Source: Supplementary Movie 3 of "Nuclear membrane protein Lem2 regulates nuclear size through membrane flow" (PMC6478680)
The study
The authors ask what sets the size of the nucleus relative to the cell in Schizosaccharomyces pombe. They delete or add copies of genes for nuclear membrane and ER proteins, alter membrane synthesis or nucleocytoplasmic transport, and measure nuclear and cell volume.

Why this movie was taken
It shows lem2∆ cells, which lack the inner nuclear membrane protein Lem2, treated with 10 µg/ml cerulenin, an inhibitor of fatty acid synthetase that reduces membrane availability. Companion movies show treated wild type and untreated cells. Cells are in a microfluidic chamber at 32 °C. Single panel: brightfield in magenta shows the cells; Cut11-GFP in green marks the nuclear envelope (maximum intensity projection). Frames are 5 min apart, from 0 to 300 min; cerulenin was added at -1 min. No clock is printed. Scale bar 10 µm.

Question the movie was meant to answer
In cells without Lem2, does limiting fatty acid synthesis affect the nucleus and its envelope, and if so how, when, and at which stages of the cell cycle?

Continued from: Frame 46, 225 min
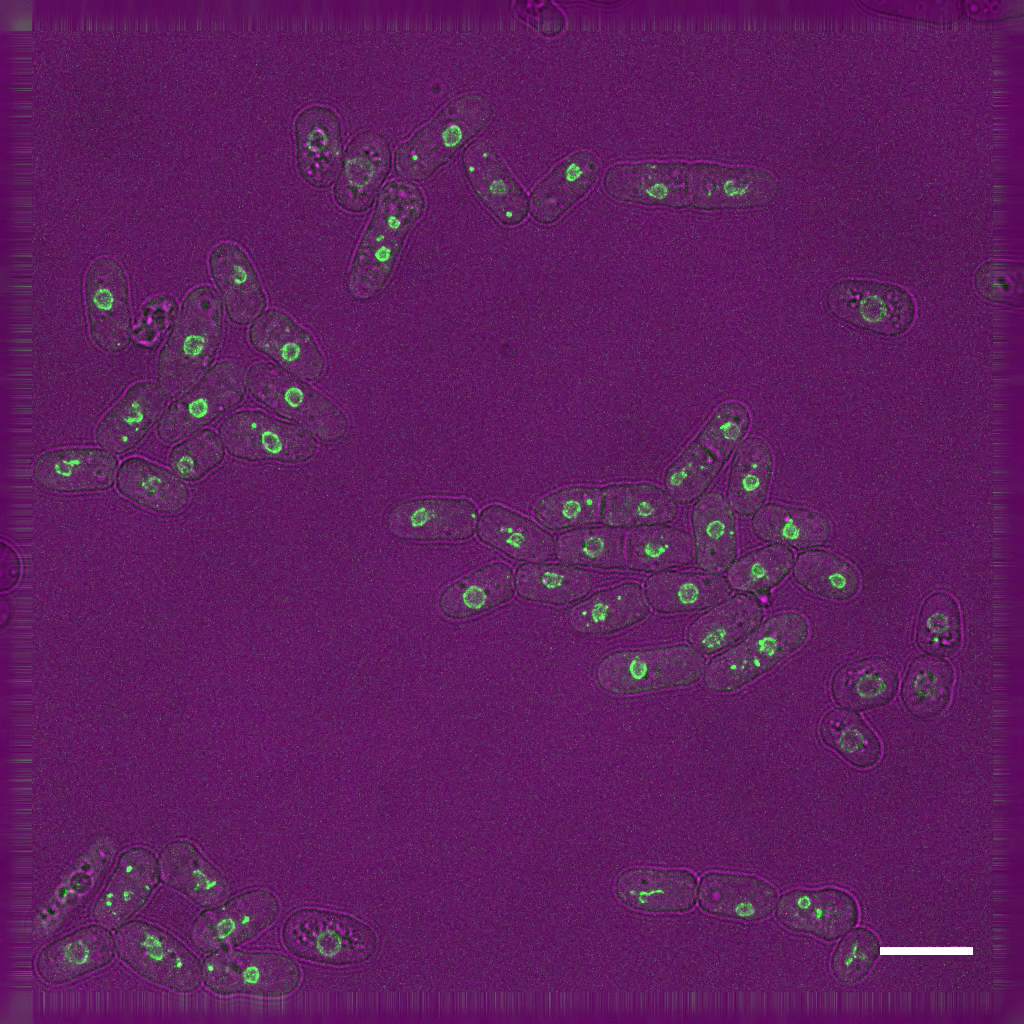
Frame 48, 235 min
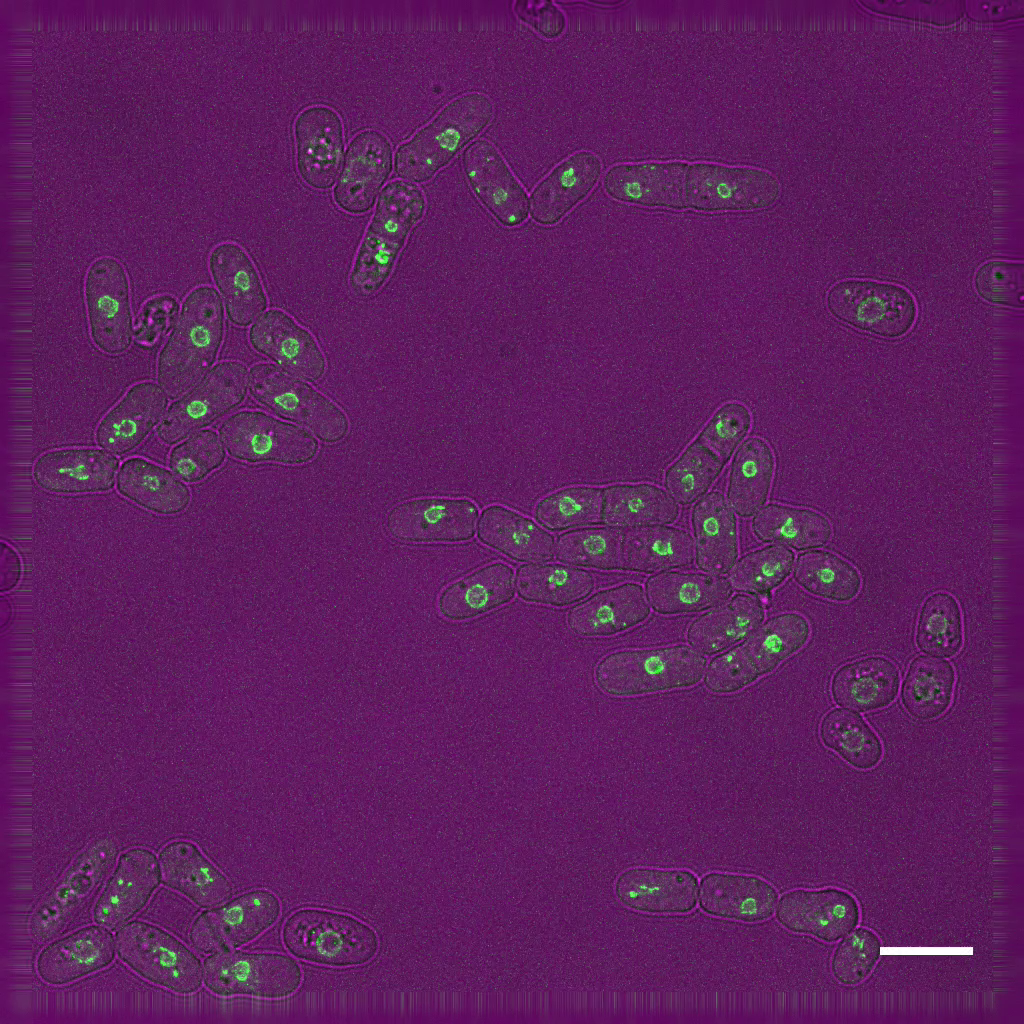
Collapsed envelopes can still close into rings this late, so surviving Cut11-bearing membrane remains able to remodel, probably by resealing, although no nucleus divides. Of the unequal central sisters, the smaller nucleus regains a small ring with a bright focus while the larger stays round, so the flattening at 225 min was transient. In the left-hand cluster, one cell's irregular mass becomes a ring with stray foci, and a neighbour's oval nucleus rounds up. The ragged nucleus in the upper-right septated pair also gathers into a small ring.

Recovery is not general. In the left-hand cluster, another round nucleus is flattened and patchy by 235 min, and at the lower edge of the central cluster one cell's Cut11 disperses into foci. The thin bar in the lower-right chain persists but becomes discontinuous.

The unseptated upper cell narrows and turns granular, possibly dying, though an earlier narrowed cell recovered for a while. Beside it, one granular cell's faint Cut11 outline is hard to make out at 235 min; a single frame cannot show that its envelope has failed.

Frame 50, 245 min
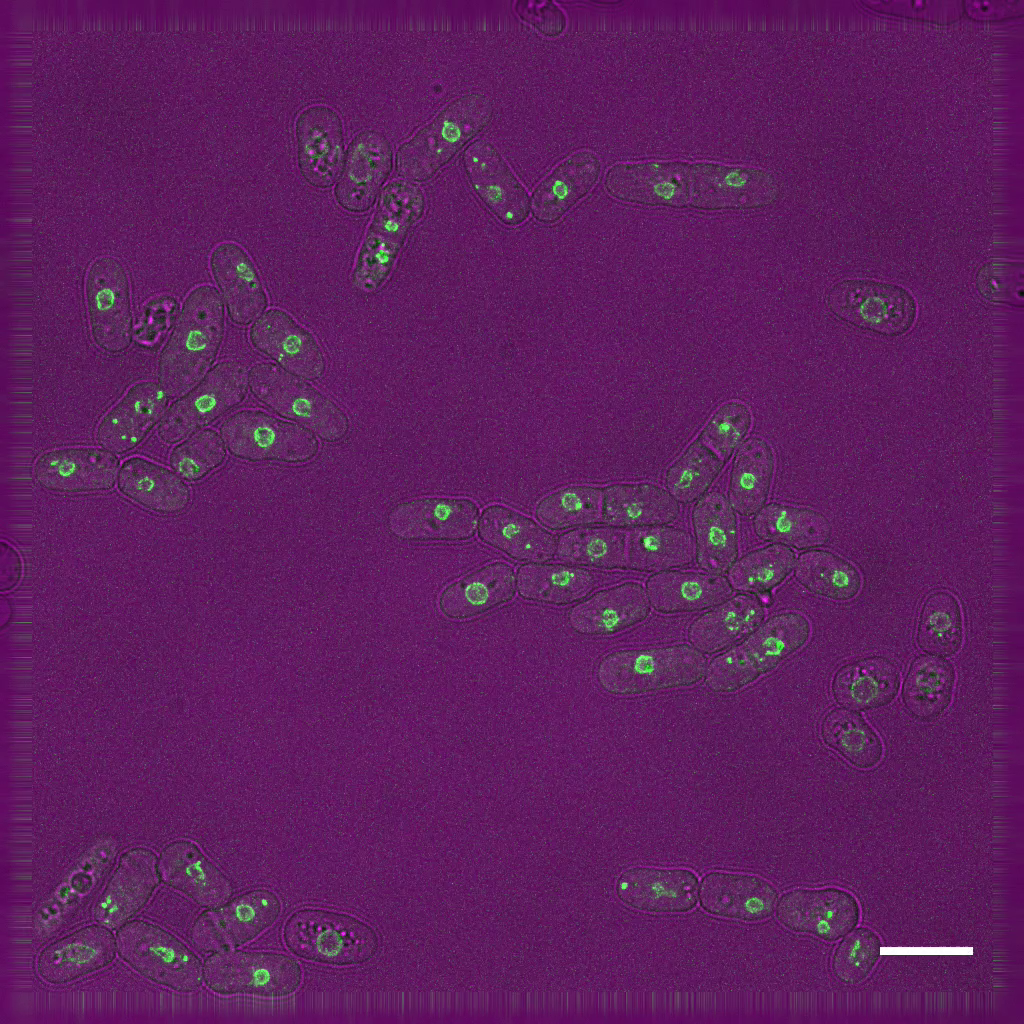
Resealing continues but remains fragile, and no nucleus divides. In the left-hand cluster, the cell whose Cut11 had just regathered into a ring loses it by 240 min, and scattered foci persist at 245 min. That envelope probably ruptured again, without stretching first. Its lower neighbour does the reverse, as the flattened, patchy envelope gathers into a small ring. Two ragged nuclei at the left end of the central cluster also close into rings.

In the lower-right chain, the left cell's thin bar shortens into a loose patch, leaving a bright Cut11 focus at the cell end. Force may have torn membrane, perhaps with a spindle pole body, from the nucleus. Two cells along, a very small ring stays closed throughout; extra Cut11 material lies against it at 240 min and is a separate focus at 245 min, so membrane can sit outside a nucleus without breaking it.

One granular upper cell shows a faint but large oval Cut11 outline. The adjacent narrowed cell stays narrow and granular, making death more likely.

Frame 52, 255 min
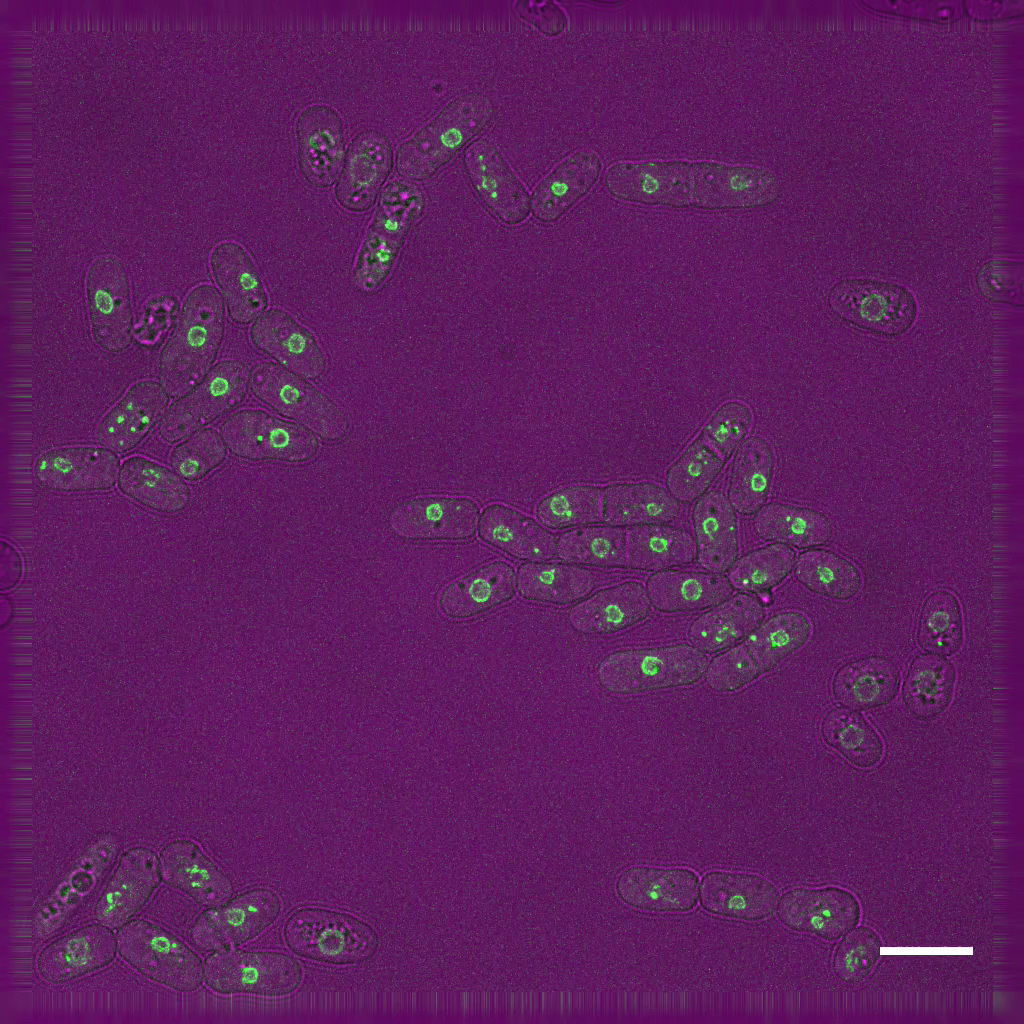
Damaged nuclei keep switching between closed and broken envelopes without dividing, and sister cells do so independently. In the upper-right septated pair, the right nucleus keeps its ring until 250 min but is faint and ragged at 255 min, consistent with rupture, while its partner is irregular at 250 min and a small ring again at 255 min. In the left-hand cluster, two rings at the lower edge flatten and break into patches, so resealing did not last there. The top cell's irregular envelope instead rounds up, as do a compact clump in a central septated pair and a streak in the lower-left group.

In the lower-right chain's left cell, a bright Cut11 focus lies near the cell middle by 250 min and beside the patchy envelope at 255 min. If it is the same focus, it was probably still tethered, so my suggestion of tearing is weakened.

The granular cells at right keep faint, large outlines, perhaps because low activity spares them mechanical strain.

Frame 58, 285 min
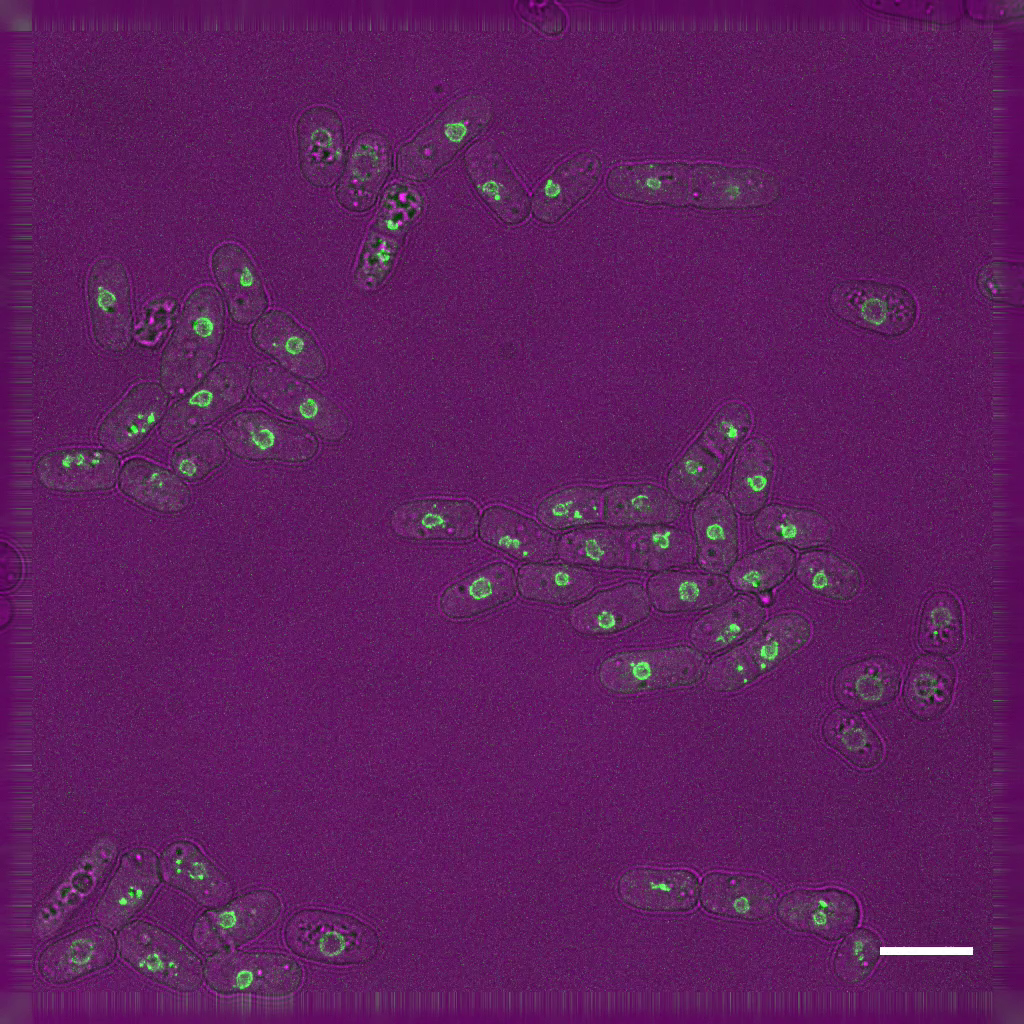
Nuclei keep rupturing and rounding up with no division and almost no cell growth. Cell outlines barely lengthen in half an hour, probably because lipid shortage now limits the whole cell. The undivided nuclei that shrank earlier neither recover nor lose much more: the still-round ones in the left-hand cluster mostly measure about 2.4–2.7 µm, as they did at 190 min, against about 3 µm in the first hour. Nuclear size therefore seems to have settled at a lower level, perhaps set by the envelope that remains. The continuing damage needs no anaphase stretch and may reflect microtubule forces on a weak envelope.

Sisters still fail separately. In the central cluster's upper septated pair, the left nucleus holds its ring until about 270 min, then becomes flattened and patchy, while its partner opens from an irregular form into an oval ring. In the pair below, the right nucleus goes ragged by 260 min, scatters, and is a compact clump by 285 min beside an intact sister. The large nuclei stay nearly round while small neighbours flicker between ring and patch, perhaps because they have less spare surface.

In the upper group, scattered Cut11 regathers into a small ring. In the lower-right chain, the left cell's Cut11 disperses, then re-forms a short bar, still without separating.

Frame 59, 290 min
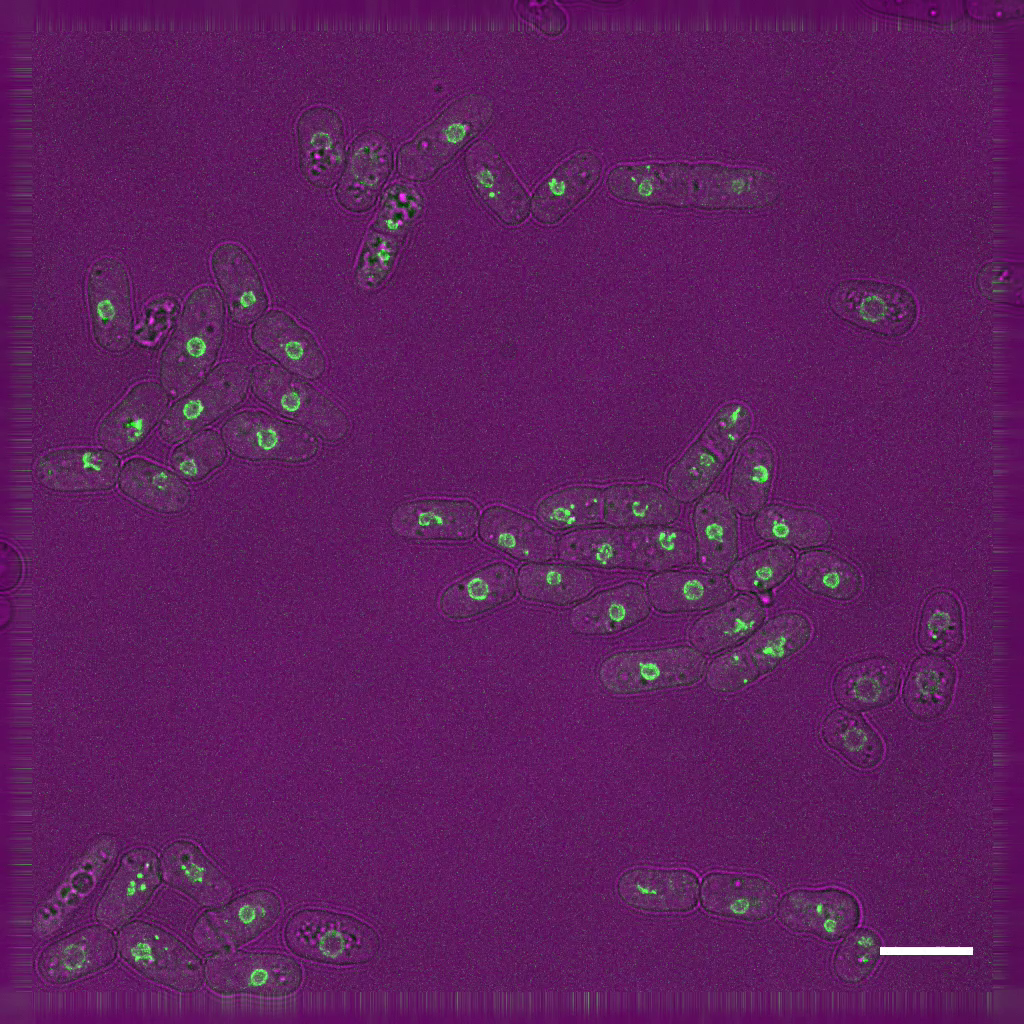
Closed nuclei are still being pushed around their cells, and moving does not by itself break them, while no nucleus divides. In the left-hand cluster, three nuclei each shift about 2 µm in five minutes, two staying round and the top cell's elongated nucleus becoming a compact ring as it nears the cell end. A teardrop nucleus below them also rounds up as it moves, so its point was a transient deformation, probably from microtubule pushing. Movement this fast suggests that the cytoskeleton still exerts force although cell growth has nearly stopped.

Repair and damage continue side by side. In the central cluster, a left-end cell's clumped Cut11 closes into a small ring, leaving one focus behind, and a patchy nucleus on the right also rounds up. The leftmost cell's oval envelope instead becomes ragged, and the oval ring that had just opened in the upper septated pair is broken again, so that recovery was brief. In the left-hand cluster, scattered foci gather into a mass without forming a clear ring.

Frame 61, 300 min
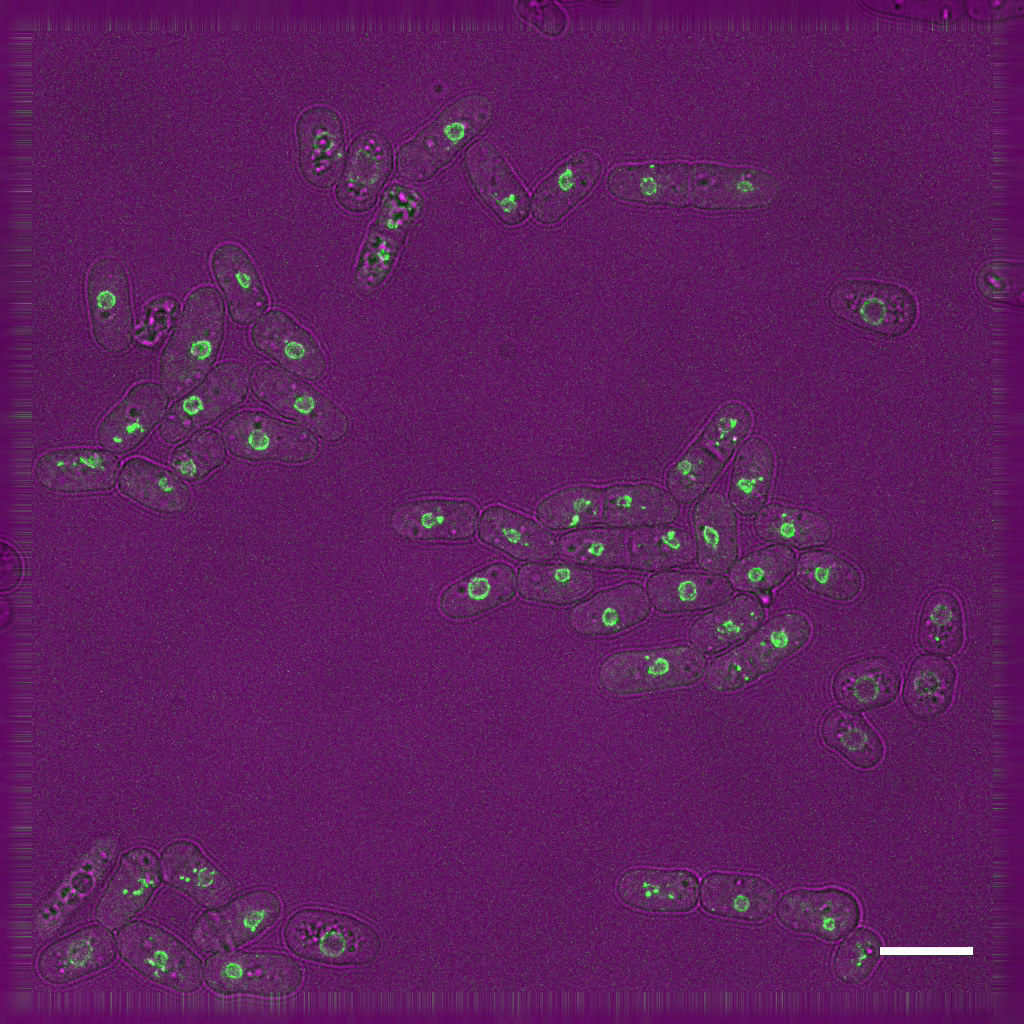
The nuclei end the movie still cycling between collapse and recovery, with no new division. In the central cluster's lower cell, clumped Cut11 closes into a ring by 295 min and holds it at 300 min, leaving foci behind. Its neighbour only stretches into a streak and clumps again. In the upper septated pair, both irregular envelopes gather into small rings at 295 min but are patchy again at 300 min, while the compact nucleus in the next cell turns ragged. One round central nucleus becomes pointed at both ends at 300 min, from either microtubule pushing or early spindle elongation.

Force is still reaching nuclei: in the left-hand cluster, the top cell's nucleus moves almost 3 µm back from the cell end and becomes elongated. The lower-right chain's left bar breaks into foci.

Over five hours, then, early failures clustered around mitosis; from about 90 min undivided nuclei shrank, many while still closed, and later collapse and rounding recurred without anaphase. Loss of nuclear contents through ruptures, or of envelope membrane into the ER, would each explain smaller nuclei, and Cut11 alone cannot tell them apart. Nor can this movie alone separate the effect of lem2∆ from that of the drug.

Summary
Fission yeast divides its nucleus inside an intact envelope, so mitosis needs extra membrane, supplied through the ER and ultimately by fatty acid synthesis. At 0 min most lem2∆ nuclei were round and about 3 µm across, though a few were already irregular or unequal. Under cerulenin, the first failures clustered around division: by 40–80 min several nuclei stretched then recoiled, or gave small, ragged or unequal daughters, the worst pair keeping only about half the mother's volume. Others still divided smoothly, notably the long central cells by 115 min, so some envelopes had enough surface, perhaps from ER reserves. The last clear nuclear division, at 155–165 min, gave smooth but unequal daughters.

From about 90 min nuclei without visible anaphase shrank, many while still closed and round, reaching about 2.4–2.7 µm by 150 min and staying there. Others collapsed, some within five minutes, and re-formed small, often short-lived rings. Cytokinesis continued after nuclear division had ceased, but cell growth almost stopped. At 300 min compact rings, clumps and scattered Cut11 coexisted. Lost nuclear contents or envelope membrane probably underlie the shrinkage; microtubule forces may drive the shape changes.

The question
Yes, at two stages. In mitosis (40–165 min), nuclei split unequally, shrank after splitting, or stretched and recoiled. In interphase (from about 90 min), nuclei shrank without dividing: of 12 tracked nuclei that never elongated, nine ended at roughly half to three quarters of their volume at 40–60 min. Companion movies show what each factor contributes. Untreated lem2∆ nuclei keep their size and keep dividing for 300 min, so lem2∆ alone does not do this. Treated wild type also makes unequal and collapsing daughters, but nine of 11 tracked undivided nuclei kept at least 87% of their volume. The mitotic defect thus follows the drug, and widespread interphase shrinkage needs both drug and loss of Lem2. Cell-cycle stage is inferred from shape, Cut11 shows neither leakage nor where membrane goes, and spindles are unlabelled.

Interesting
First, closed interphase nuclei lose size without losing roundness. One left-hand nucleus goes from 3.0 to 2.3 µm between 90 and 150 min. In other work Lem2 and Lnp1 maintain the boundary between envelope and ER (PMC7264229), so membrane may drain from the envelope when lipid is scarce; rupture and leakage could also contribute. I am confident of the shrinkage, moderately of the cause. An NLS-tagged fluorescent protein with an ER membrane marker would separate them.

Second, the long central cell's unequal nuclei, about 3.0 and 2.1 µm at 160 min, together keep nearly the mother's volume and remain mismatched at 300 min in separate cells. That favours off-centre pinching over leakage. Fatty acid synthase inhibition gave large and small daughters elsewhere (PMC4813296). Why sizes do not equalise is open; growth or new membrane may be needed. Following volumes after drug washout would test it.

Third, granular, barely growing cells keep nuclei of about 3 µm through 300 min while active neighbours' nuclei shrink. Low activity may spare them, but poor health or pre-existing membrane differences could explain it; confidence is low. Depolymerising microtubules in active cells would test whether force matters.

